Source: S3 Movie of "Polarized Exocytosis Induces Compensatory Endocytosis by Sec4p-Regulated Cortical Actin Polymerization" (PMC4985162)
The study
The authors use live imaging, binding assays and actin polymerization assays in budding yeast to ask whether delivery of membrane to the cell surface (exocytosis) and its retrieval (endocytosis) are directly linked, focusing on the Rab GTPase Sec4p.

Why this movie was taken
To follow single Sec4p particles beside a marker of forming endocytic sites. One living wild-type cell expresses GFP-Sec4p (green; Sec4p travels on exocytic vesicles to the plasma membrane) and Sla1p-RFP (red; a coat protein of cortical actin patches). Because GFP-Sec4p is crowded in buds, the authors bleached the whole bud with a 405 nm laser and tracked newly arriving particles in medium or large buds. Single panel, spinning-disc confocal, two-colour overlay. White circles and coloured arrowheads were added by the authors; green arrowheads point to cortical GFP-Sec4p, red ones to Sla1p. Total acquisition 1 min, played at 4 frames/s; about 24 distinct images. The caption says it starts just after bleaching, but the first frame still has bright green, so this is unsure. No clock or scale bar seen in the first and last frames.

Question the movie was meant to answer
How do GFP-Sec4p particles at the cell cortex relate in position and time to Sla1p-RFP spots?

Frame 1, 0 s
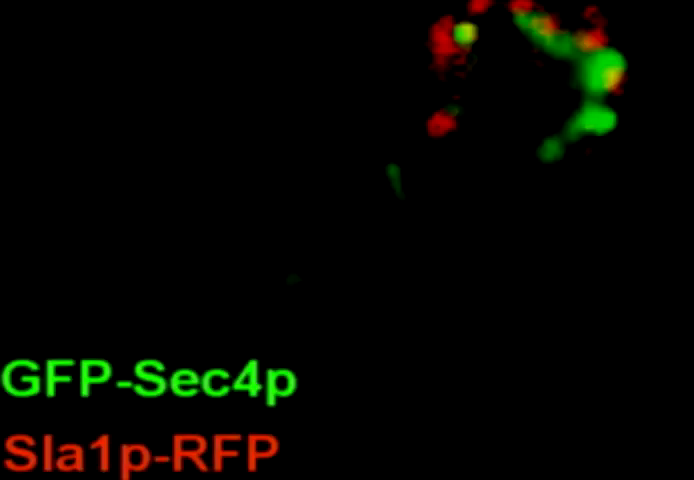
A budding yeast cell grows its bud by polarized secretion. Vesicles carrying the Rab GTPase Sec4p in its GTP form are known to be hauled along formin-built actin cables by the myosin Myo2p, then tethered by the exocyst and fused with the bud membrane. Endocytosis clusters in the same region: Sla1p joins the coat of a forming site, helps trigger Arp2/3 actin assembly, and leaves around internalization, typically after some tens of seconds. The experiment asks whether a Sec4p particle reaching the cortex has any consistent relation in place and order to a Sla1p site.

Here the bud appears strongly polarized for both pathways. Sec4p forms a crowded, curved band with bright swellings along one side of what is probably the bud cortex, while discrete Sla1p patches sit mainly along its outer edge, overlapping it in places. Across the bud, one compact Sec4p particle abuts a Sla1p cluster, the clearest candidate pair. Fainter Sec4p spots farther away, probably toward the neck or mother, could be vesicles in transit. So much Sec4p suggests that this image precedes bleaching, or that bleaching was incomplete. In such a crowd, overlap at light-microscope resolution may be chance and cannot show which protein arrived first.

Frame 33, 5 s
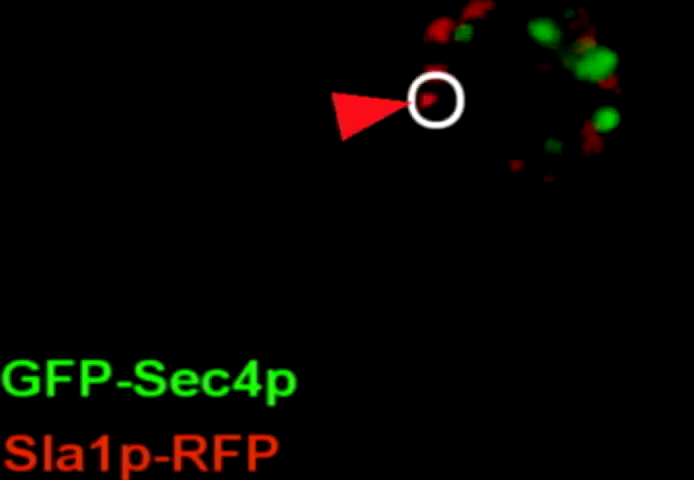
The bud cortex is turning over endocytic sites within seconds, and a new one seems to be assembling where the authors have drawn the circle. Sla1p is barely detectable there at 3 s and clearer at 5 s, with no visible Sec4p, so coat recruitment probably began without a resident Sec4p particle. A faint Sec4p spot lay close by at 0 s, however, so an earlier visit is not excluded. The neighbouring Sla1p patch was gone by 3 s, perhaps through internalization and uncoating, or by leaving the focal plane.

The Sec4p band has thinned into separate particles that stay nearly in place, as tethered vesicles would. Bleaching, fusion followed by Rab release, or loss of focus could each explain the dimming. Across the bud, Sla1p strengthens beside a bright Sec4p particle that was already there, giving the opposite apparent order. The particle beside the original Sla1p cluster fades while Sla1p persists, so no single sequence is established yet.

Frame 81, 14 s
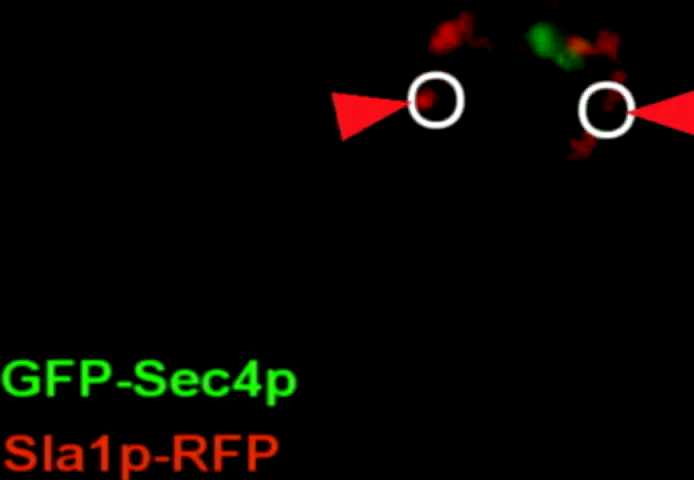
Sec4p is leaving the bud cortex particle by particle while Sla1p stays or builds up at or near some of the vacated places. The bright particle across the bud holds its position through 8 s and is gone from there by 11 s. By 14 s, faint Sla1p lies inside the newly circled spot, close to where it had been. That order suggests vesicle first, coat second, although faint Sla1p was already just outside the particle at 8 s. The next Sla1p patch keeps most of its signal after a smaller Sec4p particle, seen against it at 8 and 11 s, vanishes.

The loss is gradual as well as local: the bright particle shrank and dimmed steadily before it disappeared, and total Sec4p signal falls in every image. A single tethered vesicle is reported to keep constant Sec4p signal and then lose it suddenly at fusion (PMC9671497), so these large particles are more likely clusters emptying by successive fusions, fading by photobleaching, or both. GTP hydrolysis and GDI extraction after fusion are known biochemistry not seen here. Bleaching alone fits less well, because one part of the Sec4p band persists while its neighbour fades; loss of focus remains possible. The first circled site retains Sla1p throughout without visible Sec4p, so its coat does not need a Sec4p particle to stay there.

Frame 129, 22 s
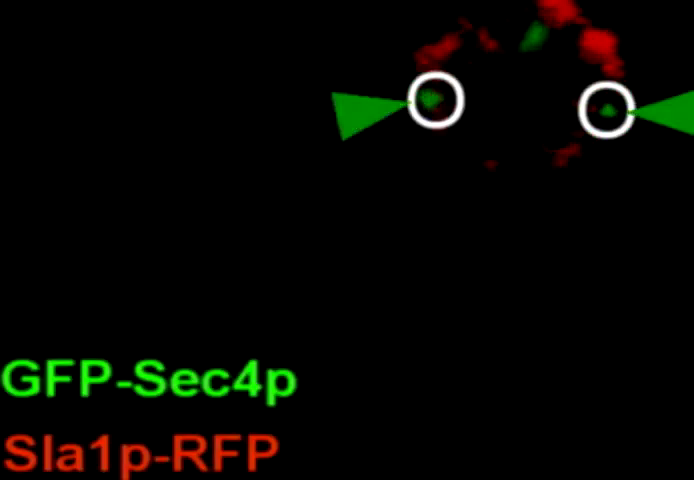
Sec4p has joined two endocytic sites that already carried Sla1p, and both coats are now largely gone. Each circled site shows Sla1p with no obvious Sec4p at 14 s, overlapping signals at 16 and 19 s, and mainly Sec4p by 22 s. The first site, Sla1p-positive since about 5 s, is the firmer example of coat first. At the second, Sla1p was faint and slightly to one side at 14 s, and it brightens several-fold in the same image in which Sec4p appears, so the two arrive almost together at this sampling. That site shows the last step best, because Sec4p stays in the same place while the coat fades from it.

Sla1p probably left by uncoating around internalization, since bright Sla1p on neighbouring patches argues against general bleaching. Sec4p arrived between frames, so its source is unresolved: a newly docked vesicle, or Sec4p moving along the membrane from an exocytic site. Late arrival would suit a role in site maturation, perhaps promoting Arp2/3 actin assembly, but actin is unlabelled. Meanwhile, the Sec4p band shrinks to one spot as Sla1p brightens nearby.

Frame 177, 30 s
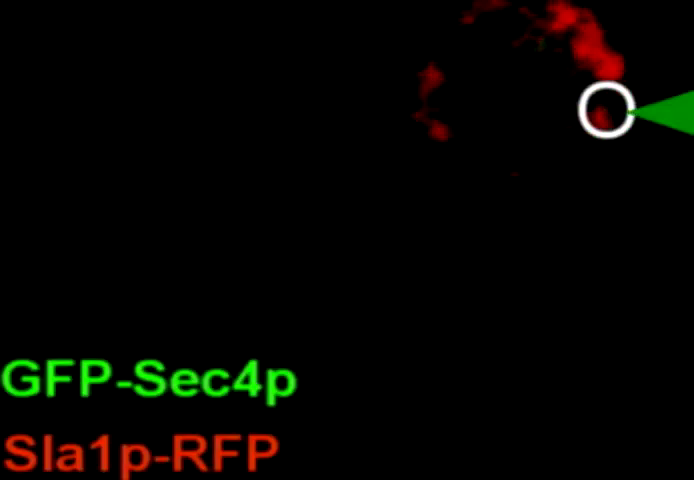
Sec4p now leaves the cortex at both circled sites, while the endocytic coats of one flank gather into a brighter, nearly continuous cluster. Sla1p in this cluster rises by about 40% between 22 and 27 s. At the circled site beside it, Sec4p stays almost in place through 27 s, with faint Sla1p next to it at 27 s; by 30 s Sec4p is gone and Sla1p is stronger. This may be a new coat forming beside where Sec4p had been, or the earlier coat returning to focus, so my reading that its loss marked internalization is less secure. At the opposite site Sec4p also lasts to 27 s, then disappears, while Sla1p gathers mainly to either side of its position. There the Sec4p signal halves and shifts slightly inward between 22 and 25 s, so it need not be one unchanged particle.

Sec4p was present for about 11 s. Fast imaging puts tethering of one vesicle nearer 5 s; a cell with only tagged Sec4p is slower, and vesicles docking in turn at one hot spot can look like a single long event (PMC9671497). A slow vesicle, several vesicles in turn, or a membrane patch all fit. The last band remnant also fades to near nothing by 30 s. Such near-synchronous losses could reflect weaker GFP detection; persistent Sla1p argues against a general focus shift.

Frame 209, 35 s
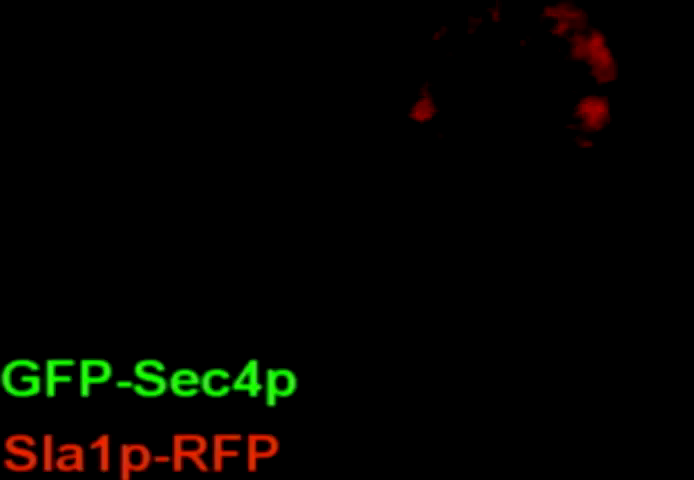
Endocytic coats are now building close to where Sec4p was last seen, on both sides of the bud, but each is centred about one spot width away from it. Beside the large Sla1p cluster, the small Sla1p spot already present when Sec4p disappeared grows into a compact, bright patch by 33 s and persists, somewhat dimmer, at 35 s. On the opposite side, the two flanking Sla1p patches fade while the faint signal between them strengthens into a single patch, a little outside Sec4p's last position. Fresh assembly explains this better than a uniform return to focus, since neighbouring patches change in opposite directions, though lateral movement or merging is possible across the bud. The large cluster itself loses signal between 33 and 35 s, perhaps as several of its sites internalize.

A vesicle-first order therefore remains possible, but the offsets weaken it, and both places carried Sla1p before Sec4p came, so repeated use of the same cortical zone fits too. No Sec4p is visible anywhere. Polarized secretion probably has not stopped, so vesicles may be arriving with bleached or too little GFP-Sec4p, and these coats cannot be called Sec4p-free.

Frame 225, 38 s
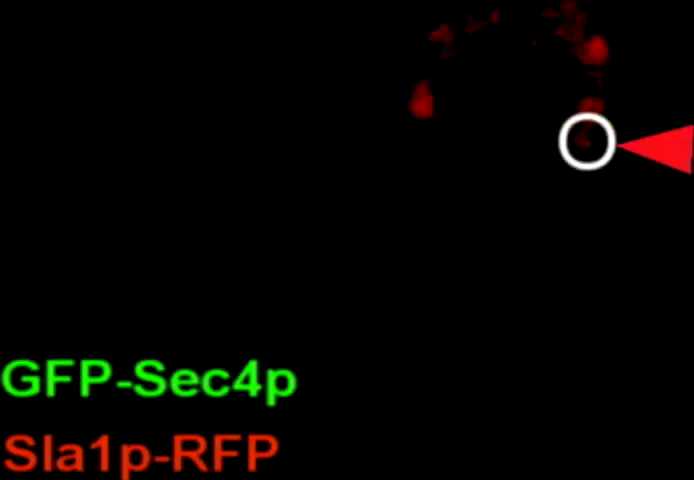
A new endocytic site may be starting at the bud cortex, just beyond the compact patch beside the large Sla1p cluster. The authors mark it as a Sla1p site, but its coat is still sparse: a faint spot was already there at 35 s, and it is not clearly brighter at 38 s. No Sec4p is visible with it, so if this spot matures, Sla1p comes first in detectable order. An unlabelled or bleached vesicle could still have preceded it.

The compact patch that grew near Sec4p's last position now dims to about a third of its signal and shrinks, and the large cluster narrows to one bright patch with weak remnants. Coats probably disassembled as sites internalized, although actin and membrane are unlabelled. On the opposite side of the bud the main patch grows, by about 70%, and a small patch nearby strengthens, which argues against general bleaching. The marked spot could instead be a remnant or fragment of its dimming neighbour, since faint signal links the two.

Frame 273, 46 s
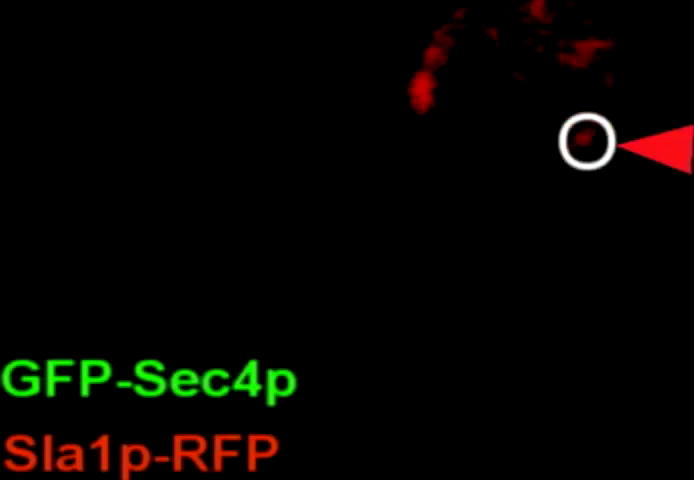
The marked endocytic site is slowly gaining coat, and no Sec4p is visible with it. Its Sla1p stays faint at 41 s, then becomes slightly stronger and more compact at 44 and 46 s, without leaving its place at the cortex. The neighbouring compact patch is gone by 41 s, so the marked spot outlasts it, which weakens my earlier idea of a dying remnant. A separate young site is now more likely, with Sla1p detectable before any Sec4p, although a bleached or dim vesicle could still have come first.

Other sites are at different stages. Across the bud, the main Sla1p patch brightens and lengthens while patches beside it strengthen by 44 s, probably several coats too close to resolve. The bright patch left from the large cluster spreads toward the bud interior, then dims by 46 s, as coats internalizing and disassembling might do, though overlapping sites or a focus change could look similar.

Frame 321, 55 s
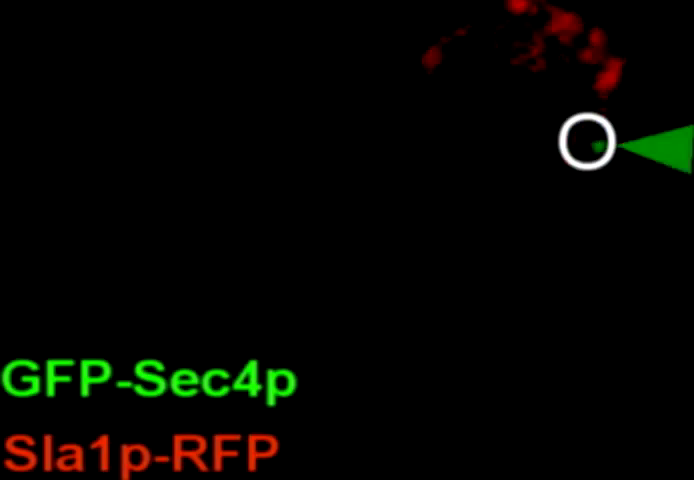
Sec4p joins the endocytic site that was slowly gaining coat, just as that coat peaks. Sec4p appears at 49 s against existing Sla1p, which brightens more than twofold in the same image, and overlaps it through 52 s, offset along the cortex toward the neighbouring coats. Sla1p has weakened by 52 s and is gone at 55 s. This repeats the coat-first order, with a visible coat of nearly 20 s before its loss, which suits a coat lost around internalization.

What follows is less certain. The Sec4p spot inside the circle at 55 s lies more than one spot width from where Sec4p and Sla1p had overlapped, farther outward and on the other side of the original coat. It may be the same particle moved along the membrane, or a second particle arriving as the first disappears. Either reading keeps Sec4p at the cortex rather than carried inward, but it does not show one particle outlasting its coat in place.

Sec4p also appears at two other places at 49 s and is gone by 55 s, one of them across the bud just beyond the shrinking Sla1p patch, without visible coat. Secretion therefore had not stopped, and fading GFP detection explains the earlier gap less well. Sla1p builds at neighbouring sites, arguing against general bleaching.

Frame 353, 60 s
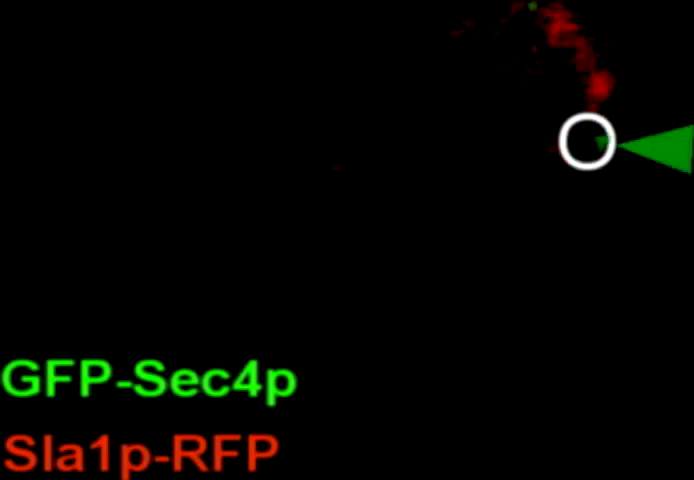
Sec4p remains at the edge of the circled cortical site after the coat has gone. It sits a little farther outward at 57 s than at 55 s, with no Sla1p on it. Its signal at 60 s is identical to that at 57 s, so the last image adds no independent evidence of persistence. It also lies more than one spot width from where Sec4p overlapped the coat at 49 to 52 s, so an 11 s residence holds only if one particle moved; two successive particles of several seconds each fit as well. In both cases Sec4p is at the cell surface, on a tethered vesicle or a small membrane patch, rather than being carried inward with the endocytic vesicle.

Farther along the cortex, the order may be repeating: a Sec4p spot appears at the edge of a bright Sla1p patch at 57 s, and by 60 s that coat has mostly faded while Sec4p remains. The isolated Sla1p patch on the opposite side is also nearly gone, probably by uncoating, though such widespread dimming could include bleaching or focus loss; one patch beside the circle stays bright.

The recurring order is coat first, then Sec4p as the coat peaks or soon after, then Sec4p without coat at or near the site. This fits recruitment to maturing sites, but vesicles docking by chance in a crowded bud are not excluded.

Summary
A budding yeast cell adds membrane to its bud by Sec4p-guided exocytosis and retrieves it through actin-driven endocytic sites, whose coats include Sla1p. Here both pathways share the bud cortex. At 0 s, Sec4p forms a crowded band bordered by Sla1p patches. The Sec4p signal falls in every image and by 14 s most of the band has gone. Two marked sites carry Sla1p first, one since about 5 s and the other faintly at 14 s. Sec4p joins both at 16 s, remains largely without coat by 22 s, and disappears between 27 and 30 s, while Sla1p on one flank gathers into a bright cluster. Sla1p then builds about one spot width from both places by 35 s, with no Sec4p visible. A third site is faint at 35 s, strengthens slowly to 46 s, gains Sec4p at 49 s as its coat peaks, and loses Sla1p by 55 s; Sec4p is then seen farther outward until 60 s. In the last image, at about 62 s, no Sec4p is left. Coat loss probably marks internalization and Sec4p loss its extraction after fusion, but neither step is shown directly.

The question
Partly. At three marked sites, Sec4p appears at or beside an existing Sla1p spot, overlaps it for a few seconds, and is seen without it afterwards. No one site shows every step cleanly. The first and third show coat first best (5 to 14 s and 38 to 46 s). The second shows Sec4p staying in place as the coat leaves (19 to 22 s), but there the two brighten in the same image. At the third, the later Sec4p (55 to 60 s) is more than one spot width from the overlap and could be another particle. Companion movies of the study mark sites in a matching order: Las17p before Sec4p, and Sec4p before Abp1p.

The movie cannot establish a general rule or mechanism. The authors chose the sites, images are nearly 3 s apart, some Sec4p appears without coat (49 s), some coats show no Sec4p, and bleached Sec4p is invisible. Chance docking in a crowded bud remains possible.

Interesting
1. Sec4p is seen at the cortex after Sla1p leaves, in place at the second site and displaced at the third. It may sit on a docked vesicle or surrounding plasma membrane, not on the internalizing vesicle. Moderate confidence. Add the actin marker Abp1p and an exocyst marker, and image faster in TIRF.

2. Coats build near where Sec4p was last seen (30 to 35 s). Exocytosis might prime the next endocytic site: in other work the exocytic v-SNARE Snc2 helps recruit the early endocytic adaptor Yap1802 to the bud (PMC13200705). The same zone may simply be reused. Low confidence. Compare new coat positions with randomized positions, and block fusion acutely with a temperature-sensitive *sec* mutant.

3. Sec4p stays about 11 s at the first two sites, longer than the roughly 5 s tethering of single vesicles in fast imaging. Cells with only tagged Sec4p are slower, and vesicles docking in turn at one hot spot can look like one long event (PMC9671497), so endocytic sites might lie at such hot spots. Low confidence, given few events. Image several times per second, measure lifetimes with and without Sla1p, and repeat in cells lacking one of the Sec4p GAPs Msb3p and Msb4p.

